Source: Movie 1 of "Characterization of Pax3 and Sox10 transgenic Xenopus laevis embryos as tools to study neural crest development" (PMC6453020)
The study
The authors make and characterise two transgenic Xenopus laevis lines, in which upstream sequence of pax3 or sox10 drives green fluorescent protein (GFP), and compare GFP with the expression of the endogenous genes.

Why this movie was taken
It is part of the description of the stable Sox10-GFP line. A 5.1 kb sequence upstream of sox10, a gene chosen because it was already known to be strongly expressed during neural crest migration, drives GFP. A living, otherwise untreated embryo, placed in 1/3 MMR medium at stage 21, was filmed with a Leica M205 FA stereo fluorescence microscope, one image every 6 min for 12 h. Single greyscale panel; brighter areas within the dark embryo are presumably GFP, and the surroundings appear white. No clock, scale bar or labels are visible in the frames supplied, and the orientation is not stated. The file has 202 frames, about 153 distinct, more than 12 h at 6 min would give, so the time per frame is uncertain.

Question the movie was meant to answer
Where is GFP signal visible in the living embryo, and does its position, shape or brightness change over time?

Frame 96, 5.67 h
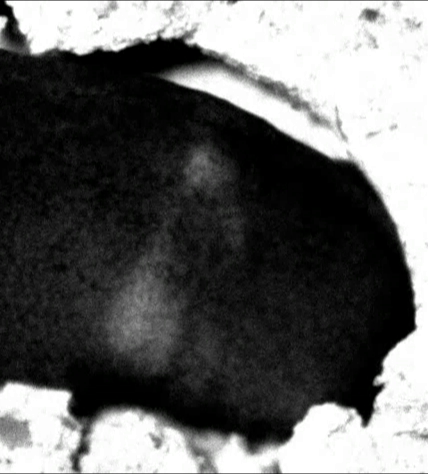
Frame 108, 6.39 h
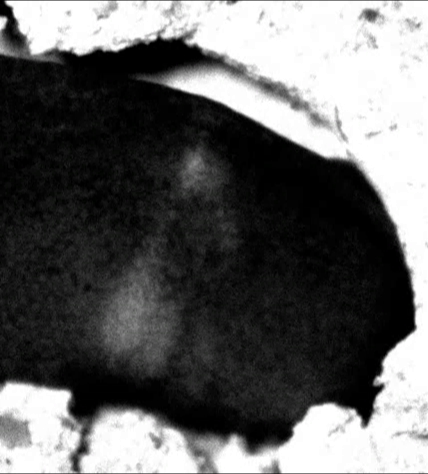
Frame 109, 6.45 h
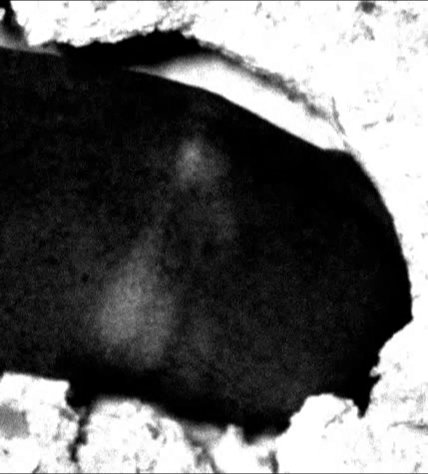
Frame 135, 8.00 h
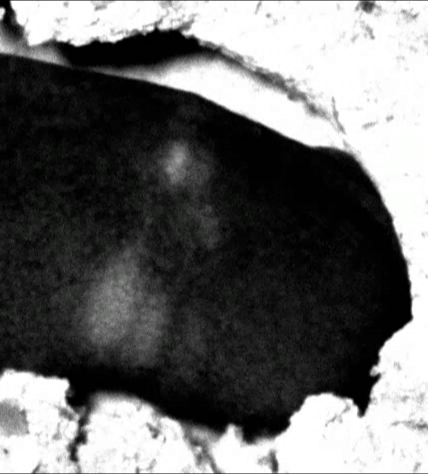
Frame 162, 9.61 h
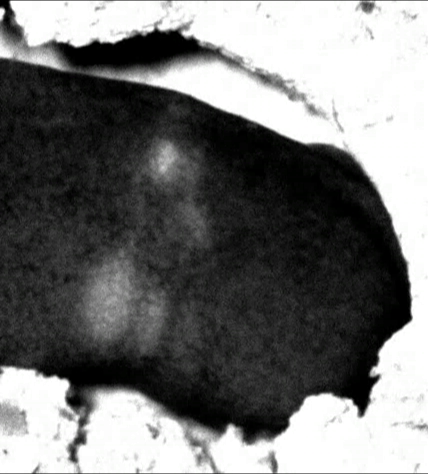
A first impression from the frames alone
The bridge between dorsal spot and ventral patch thins and nearly disappears before the patch becomes rounded lobes. Seen in frames: the band is clear to about 5.8 h. By 7.2 to 8.0 h the patch ends dorsally in a taper, and by about 9.3 h a rounded lobe lies apart from the spot, with at most a very faint thread between them. The spacing of spot and patch changes little while the band fades. Established: crest streams leave the dorsal neural tube and move ventrally. Inference: the last cells may be leaving the dorsal source and joining the ventral mass. This would be better evidence for real crest rearrangement than the position of the patch, which is confounded by body movement. Local loss of GFP, deeper position or cover by other tissue could also remove the band.

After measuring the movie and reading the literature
Frog neural crest stream thins behind the ear
In one living frog embryo, the thin glowing strip that probably runs behind the developing ear loses about 40% of its mid-length contrast while the cell mass below splits into lobes, but it never fully disappears, and whether its cells leave, dim or become hidden is not shown.

Cranial neural crest leaves the dorsal hindbrain in streams that descend past the ear rudiment into the pharyngeal arches. The first reader saw the band between a dorsal GFP spot and a ventral patch fade before the patch became lobed, and suggested that the last cells were leaving the dorsal source. This cannot be decided here: cells are not resolved, the focus test was inconclusive, and a clean trailing edge was not found.

The thinning itself is real, in this one embryo. Mid-band contrast is 39% lower in the late movie, in 24 of 24 distinct frames from frame 166, than in frames 81-95, and the band narrows from 19 to 13 pixels. It does not vanish: in the same 24 frames it stays above the 95th percentile of posterior tissue. Only the dorsal part falls near that level, around frames 104-120, and then signal returns there. The notch between the lobes appears from frame 104 and deepens meanwhile, so thinning and lobing are concurrent.

Several measurements speak against a simple emptying. The area in front of the band brightens strongly and the band's own grey value does not fall by the end, so part of the fading is contrast; the drop is 55% against the anterior side and 32% against the posterior. Loss from dorsal to ventral appears in bins scaled to the spot-patch distance, but with bins fixed to the patch the most dorsal one recovers, and close to the spot signal rises. The patch's upper edge draws toward its centre but does not recede from the spot. The spot more than doubles in contrast. Fine texture in patch and spot falls while the head outline sharpens, so depth or cover remains possible. Uniform bleaching, clipping and saturation are excluded.

The source paper already shows similar states. Fig. 5B at stage 25 has the spot and a tapering patch; Fig. 5E at stage 30 has spot, oval, thin thread and two-lobed patch. The passages read present the movie as migrating crest without describing thinning. Fig. 6 diagrams branchial crest behind the otic vesicle, and PMC4291570 states that the anterior branchial stream travels caudal to the otic vesicle into the third arch. Reading the oval as the otic rudiment, the band is most simply that stream, late in migration. Departure of cells is the likeliest main cause, at about 45%, with a brightening neighbour, depth and dimming behind it.

This is a modest change with an ordinary setting. Photoconverting band cells would decide between departure, dimming and cover.

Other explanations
1. Brightening of the neighbouring oval lowers the contrast. For: anterior-flank loss 55% against posterior 32%; interior rises 18.2 to 54.8 while ridge grey value does not fall by the end. Against: posterior-flank contrast and half-width also fall, and the ridge dips 43.5 to 37.9 before the general rise. It contributes; about 22% as main cause.
2. Band goes deeper, is covered by the growing otic vesicle, or loses focus. For: fine texture in patch and spot falls; spacing changes about 15%. Against: the head outline becomes sharper and the band narrows rather than blurs. About 18%.
3. Local GFP loss in cells that stay put. For: brightness cannot exclude it. Against: patch and spot gain contrast, and GFP is generally long-lived (established knowledge). About 13%.
4. Bleaching, clipping, saturation or display change alone. Against: opposite trends in the same frames, almost no clipping. About 2%.
Separate point: "the spot empties into the patch" is not supported; the spot's contrast more than doubles. The spot may be otic (Fig. 5 arrowhead) or dorsal neural tube signal (Fig. 6D-E).

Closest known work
Nearest: PMC6453020 (source; text passages and Figs 4-6 opened): same line, same structures, thread and lobes at stage 30; no time course. PMC4291570 (opened in part): Xenopus; four crest streams, the anterior branchial one caudal to the otic vesicle into the third arch, shown with krox20, sox10 and tfap2a; thinning of the stream is not described in the passages read. PMC6672020 (opened in part): X. tropicalis snai2:eGFP, streams leave the closing neural tube and condense in pharyngeal arches by about stage 35; different reporter. PMC2989948 (abstract opening only): Sox10-Venus mouse. What is left as new: only the measured contrast time course in one embryo. Classical Xenopus crest maps are recalled and untested.

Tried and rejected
Full disappearance: rejected, 24 of 24 late distinct frames above the null. Thinning strictly before lobing: rejected. Uniform bleaching, clipping, saturation: rejected. Spot emptying into the patch: not supported. A clean dorsal-to-ventral front, which I first favoured from s-bins: weakened, because spot- and patch-anchored bins do not both show it. Focus test: inconclusive. Null windows close to the band in a check were partly invalid, so a posterior null was used. Six searches found no paper measuring this thinning in Xenopus.

